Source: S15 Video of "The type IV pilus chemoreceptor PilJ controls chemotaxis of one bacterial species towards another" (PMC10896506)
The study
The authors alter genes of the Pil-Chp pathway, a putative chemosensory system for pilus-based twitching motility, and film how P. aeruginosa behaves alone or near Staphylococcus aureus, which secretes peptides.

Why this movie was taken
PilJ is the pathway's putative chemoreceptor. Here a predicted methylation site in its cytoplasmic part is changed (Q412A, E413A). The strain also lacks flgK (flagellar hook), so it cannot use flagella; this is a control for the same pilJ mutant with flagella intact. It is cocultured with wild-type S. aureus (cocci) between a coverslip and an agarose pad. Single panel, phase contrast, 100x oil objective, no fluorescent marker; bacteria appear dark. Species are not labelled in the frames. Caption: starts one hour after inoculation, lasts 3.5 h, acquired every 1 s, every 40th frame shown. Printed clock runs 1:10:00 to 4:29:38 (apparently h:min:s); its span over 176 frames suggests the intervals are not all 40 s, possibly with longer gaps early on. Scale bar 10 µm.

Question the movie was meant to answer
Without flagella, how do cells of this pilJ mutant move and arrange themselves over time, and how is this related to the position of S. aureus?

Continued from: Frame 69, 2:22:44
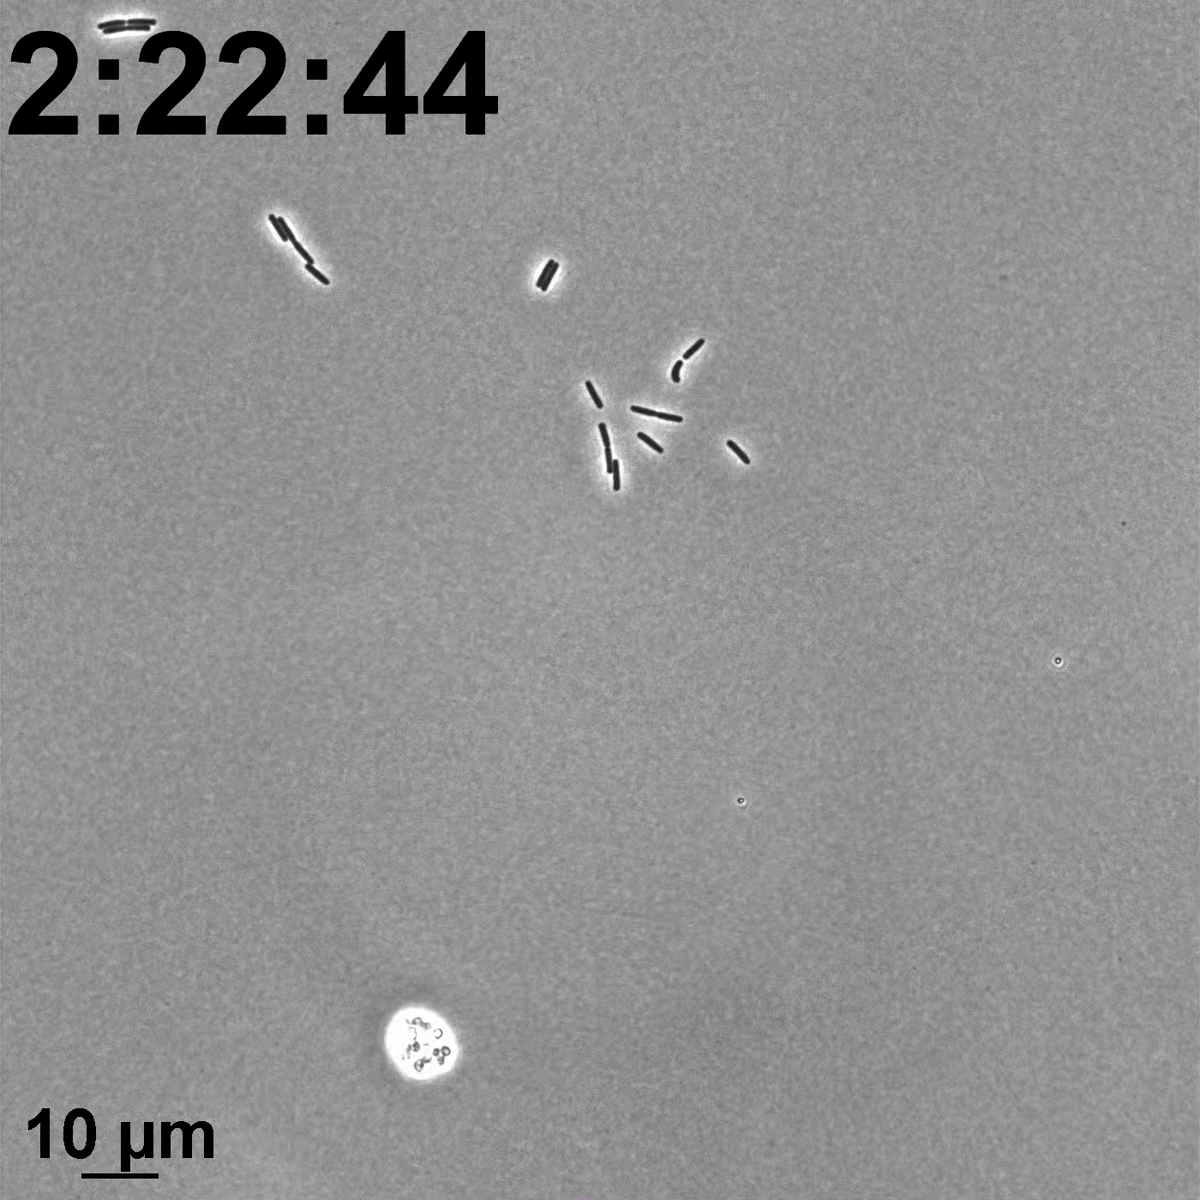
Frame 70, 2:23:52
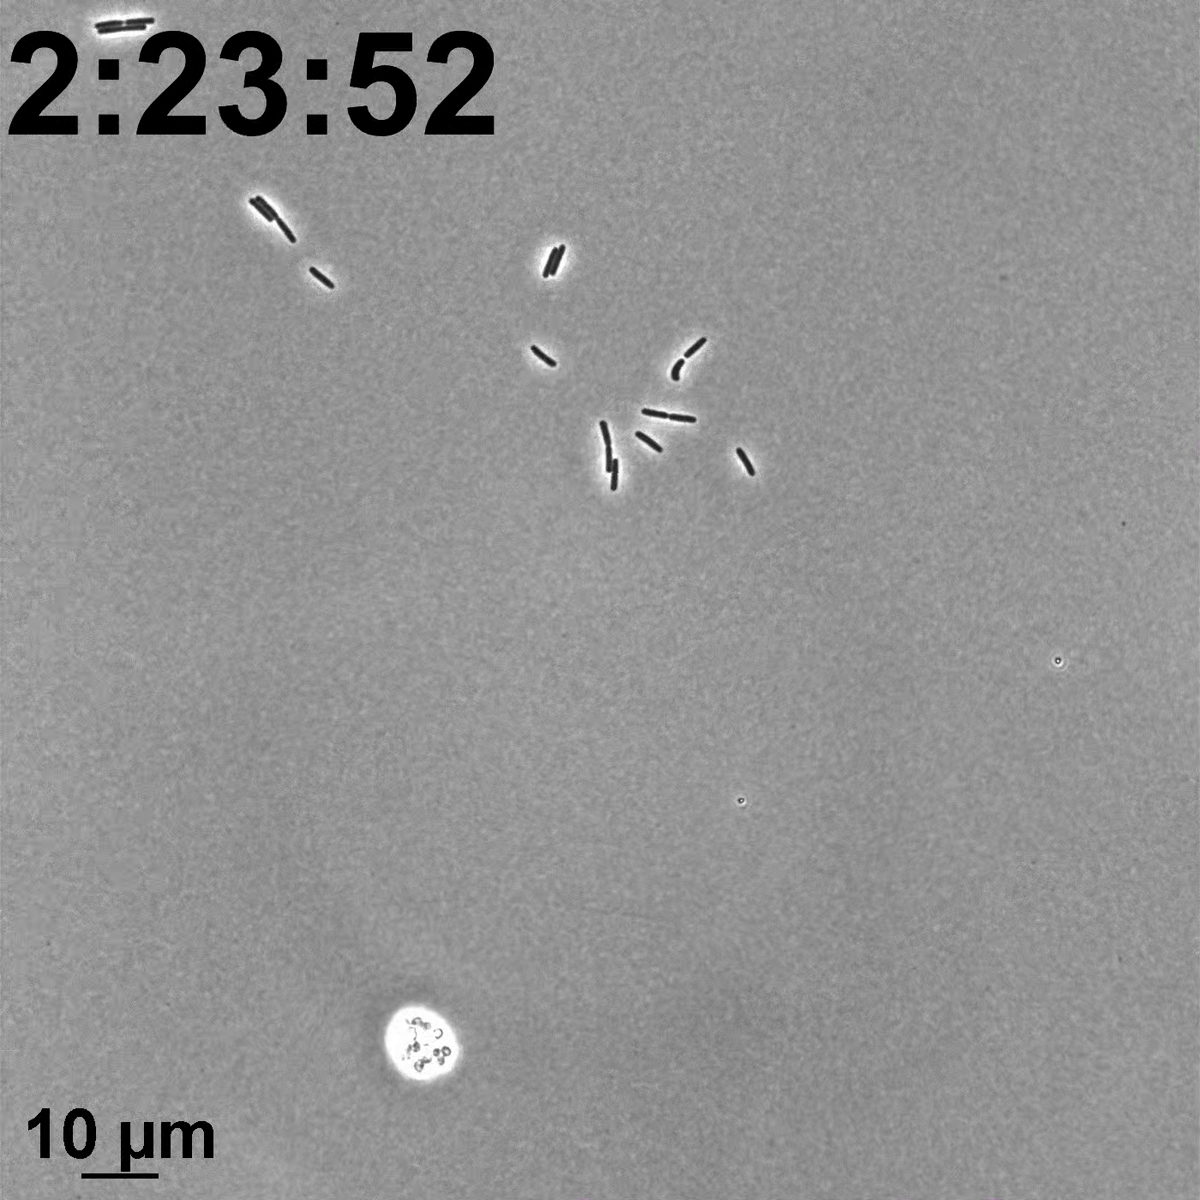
The newly separated *P. aeruginosa* daughters keep pulling away from their sisters, so the surge after division continues. The short rod beside the pair nearest *S. aureus*, most likely the daughter already sliding outward, travels about 8 µm in 68 s and turns as it goes. At roughly 0.12 µm/s it reaches the low end of typical twitching speed, so this mutant's pili can probably sustain more than brief tugs.

In the far chain, the three leading rods move outward together by about 3.4 µm, while the last daughter shifts only 0.8 µm the other way, opening a gap of about 4 µm. Opposing polar pulls probably broke this end contact; side contact and a remaining end link keep the three together.

The lone rod's paired daughters advance about 2 µm and slip into a stagger. The fast rod, far chain and paired sisters all move away from *S. aureus*; one outer rod pivots and comes only marginally closer, so no attraction appears. The cocci do not visibly change.

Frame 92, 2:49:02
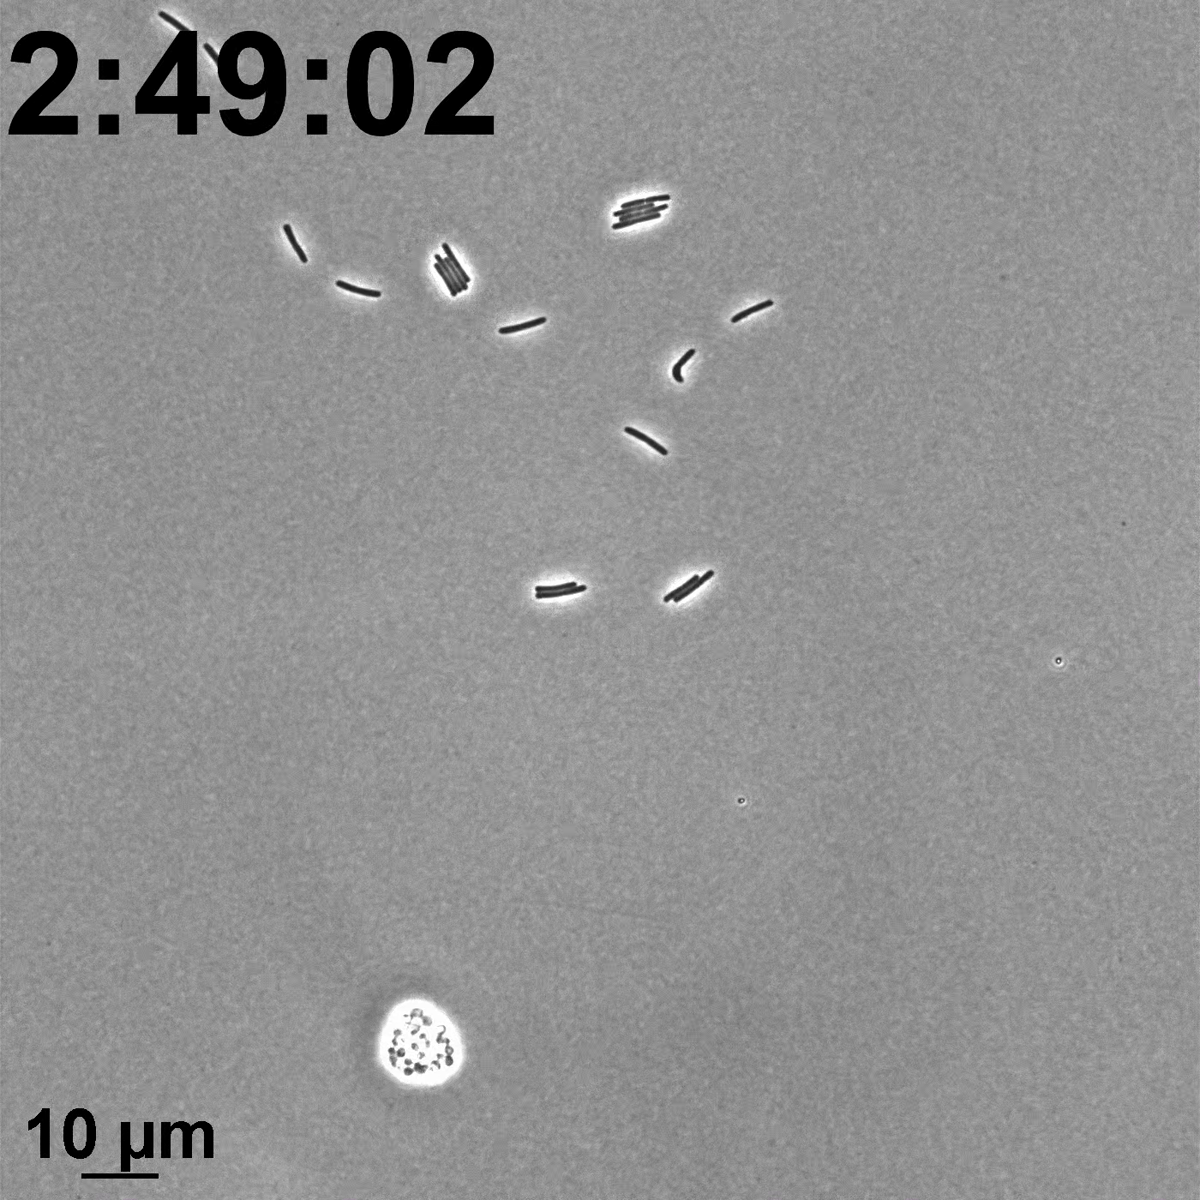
The *P. aeruginosa* rods shift from post-division scattering into pairs and small rafts, and two side-by-side pairs make the first net approach to *S. aureus*. Both pairs form near the central group by 2:28:23, then travel about 11 µm toward the cocci by 2:36. Later they turn sideways and slow, with the nearer pair ending about 60 µm away instead of nearly 80.

A peptide response is possible, but another raft of about four rods creeps away. A second, entering from the edge, moves inward along its cells' long axes at 2.5–3 µm/min, partly toward the cocci. These mixed paths do not establish bias. Aligned polar pulls probably move each raft while side contact holds it, but pairing is reversible: one outer pair separates again.

Single rods mostly elongate with little travel after 2:40, supporting a surge after division that fades. The bent rod stays put. *S. aureus* now clearly multiplies: its colony widens and contains many more distinct cocci, probably enlarging the peptide source.

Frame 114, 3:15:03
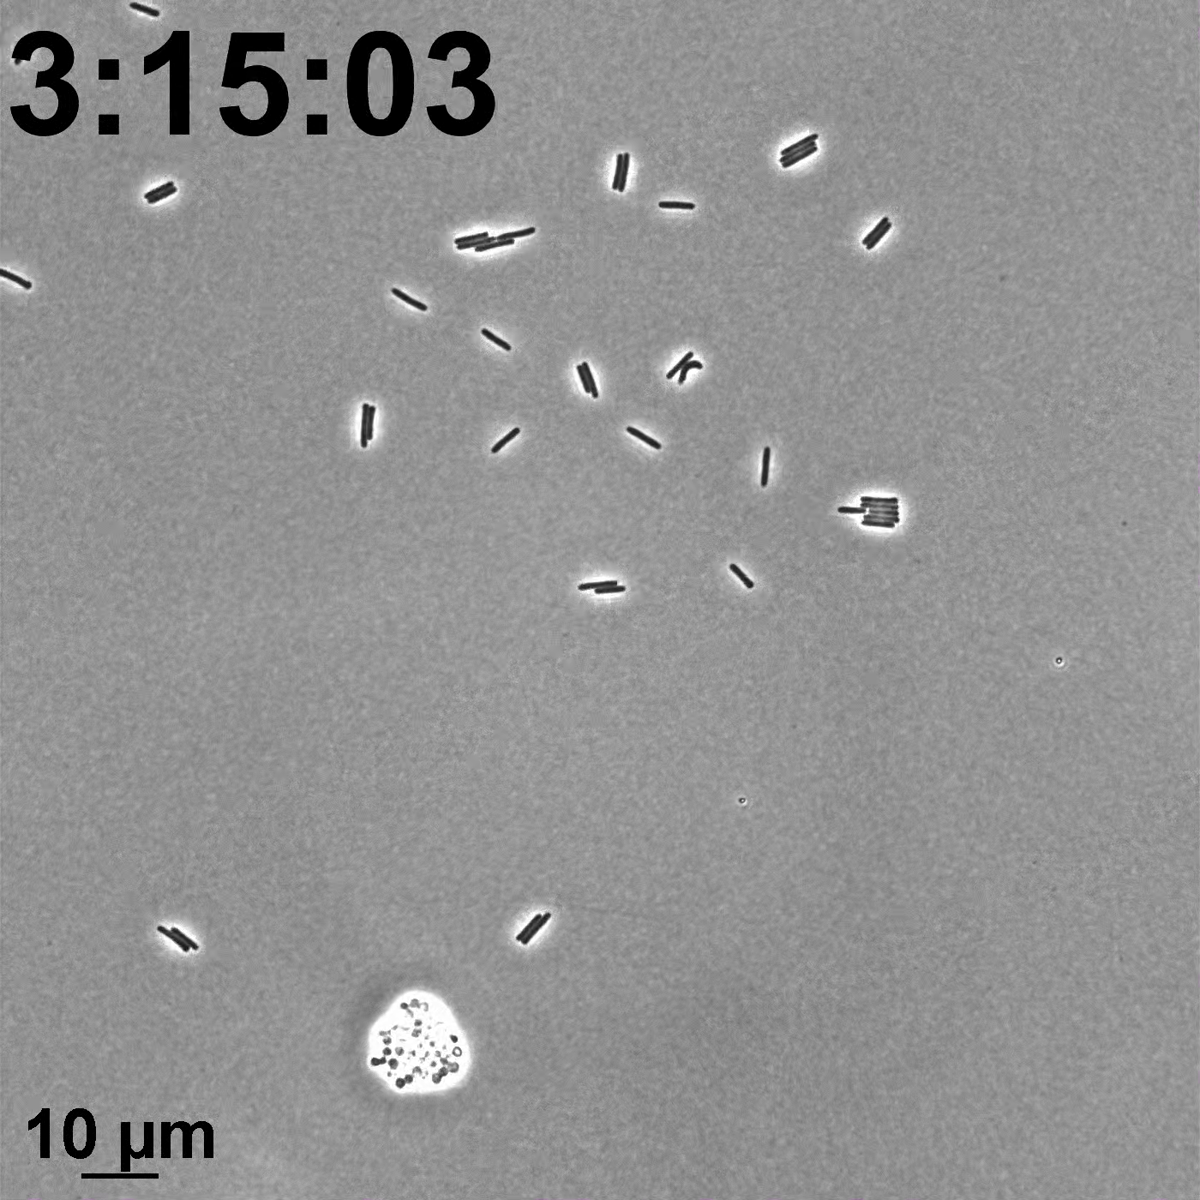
A third *P. aeruginosa* division round, 40–45 minutes after the second, sets off another surge of dispersal, and this time two pairs make sustained approaches to *S. aureus*. Rods mostly lengthen and constrict until 2:57; by 3:01:55 short daughters separate and scatter.

One side-by-side pair, probably from the group nearest the cocci, then closes from about 54 to 21 µm (centre to centre) at roughly 2.5 µm/min. It turns until its long axis points at the colony. A second pair enters from the edge and closes from about 58 to 35 µm. Persistent pulling from the forward poles with few reversals could explain both.

This strengthens the case for peptide-biased movement, but other pairs spread outward, and a raft of about six rods, assembled from central cells, travels sideways and slightly away. Any response is therefore not uniform.

The bent rod divides, leaving one curved daughter nearly in place. The cocci keep multiplying, widening their colony to about 13 µm and probably raising peptide output.

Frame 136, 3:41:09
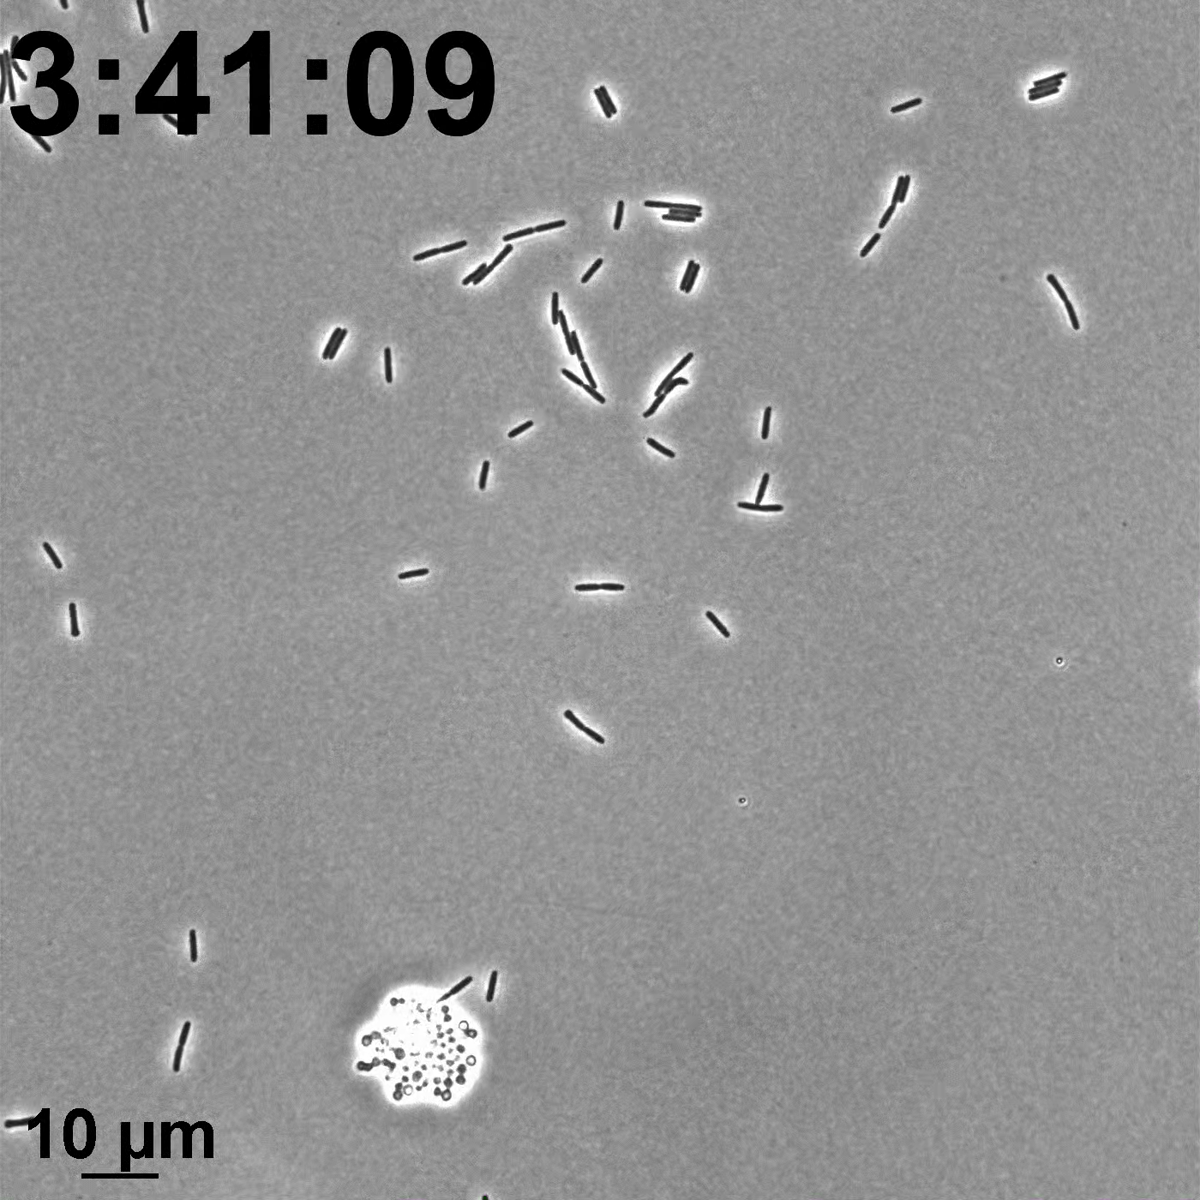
*P. aeruginosa* now not only reaches *S. aureus* but most likely passes through its colony, so this mutant can enter and leave without flagella. Both rods of the closest pair have a pole against the edge by 3:19:48. One stays there for over 20 minutes. Its partner vanishes into the colony after 3:20:59, and from 3:25:48 only a short rod-like piece shows inside the edge. At 3:34:10 a rod tip emerges about 13 µm away along the edge, and a rod of newborn size travels off. Another is seen among the edge cocci at 3:37:42 and lies beside the resting rod by 3:38:51. These are probably the partner's daughters, born while it was hidden. The halo masks the passage, which could run between, over or under the cocci. In other work, invasion of *S. aureus* colonies needs type IV pili (PMC11389416).

A lone rod also closes from about 75 to 47 µm along a curved path, supporting a bias. However, the earlier second pair passes about 30 µm to the side and separates, so its approach was not sustained, while the large raft leaves the field away from the cocci.

A fourth division round, near 3:33–3:41, again triggers dispersal; one central pair yields daughters that have moved out on opposite sides by 3:36:34. *S. aureus* keeps growing, to about 17 µm across, despite contact.

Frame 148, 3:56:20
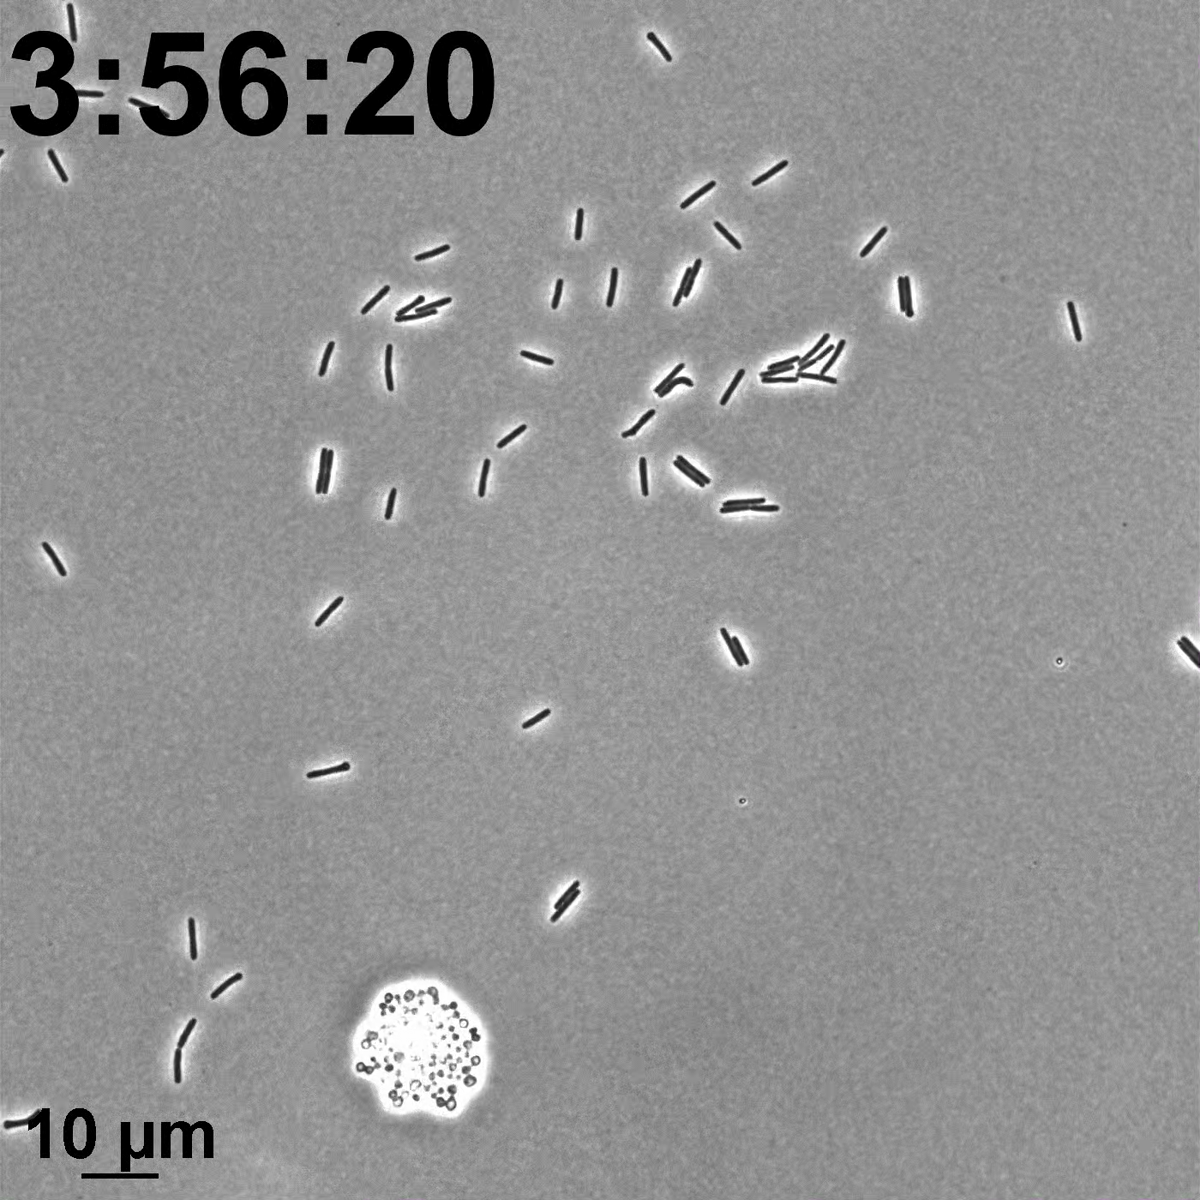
The *P. aeruginosa* cells at *S. aureus* leave on both sides of the colony, so contact is reversible and does not hold them. Two rods are still beside the edge at 3:43:30. At 3:44:42 the rod that had rested there has most likely divided: one short rod has swung out to lie against its neighbour, while a stub, probably the sister, remains among the cocci. The outer two are 22 µm from the colony's centre by 3:45:52, side by side, then slow and stall at about 27 µm. By then the stub is gone and a rod tip shows across the colony, about 13 µm away. A short rod leaves from there by 3:47:00, so the sister probably crossed the colony within about a minute, at a normal twitching speed. Opposite exits fit opposing polar pulls.

That rod moves out to a neighbour, joins it briefly, then slides off. Other approaches also remain incomplete. A lone rod closes from about 73 to 40 µm, then curves past the colony. The rod that had reached 47 µm divides, and neither daughter clearly gets nearer. This weakens the case for sustained bias that I had made from the earlier approach.

Late fourth-round divisions add short rods to the dispersing population, while a raft of about seven assembles and then splays apart. The cocci reach about 18 µm across, with no visible disruption.

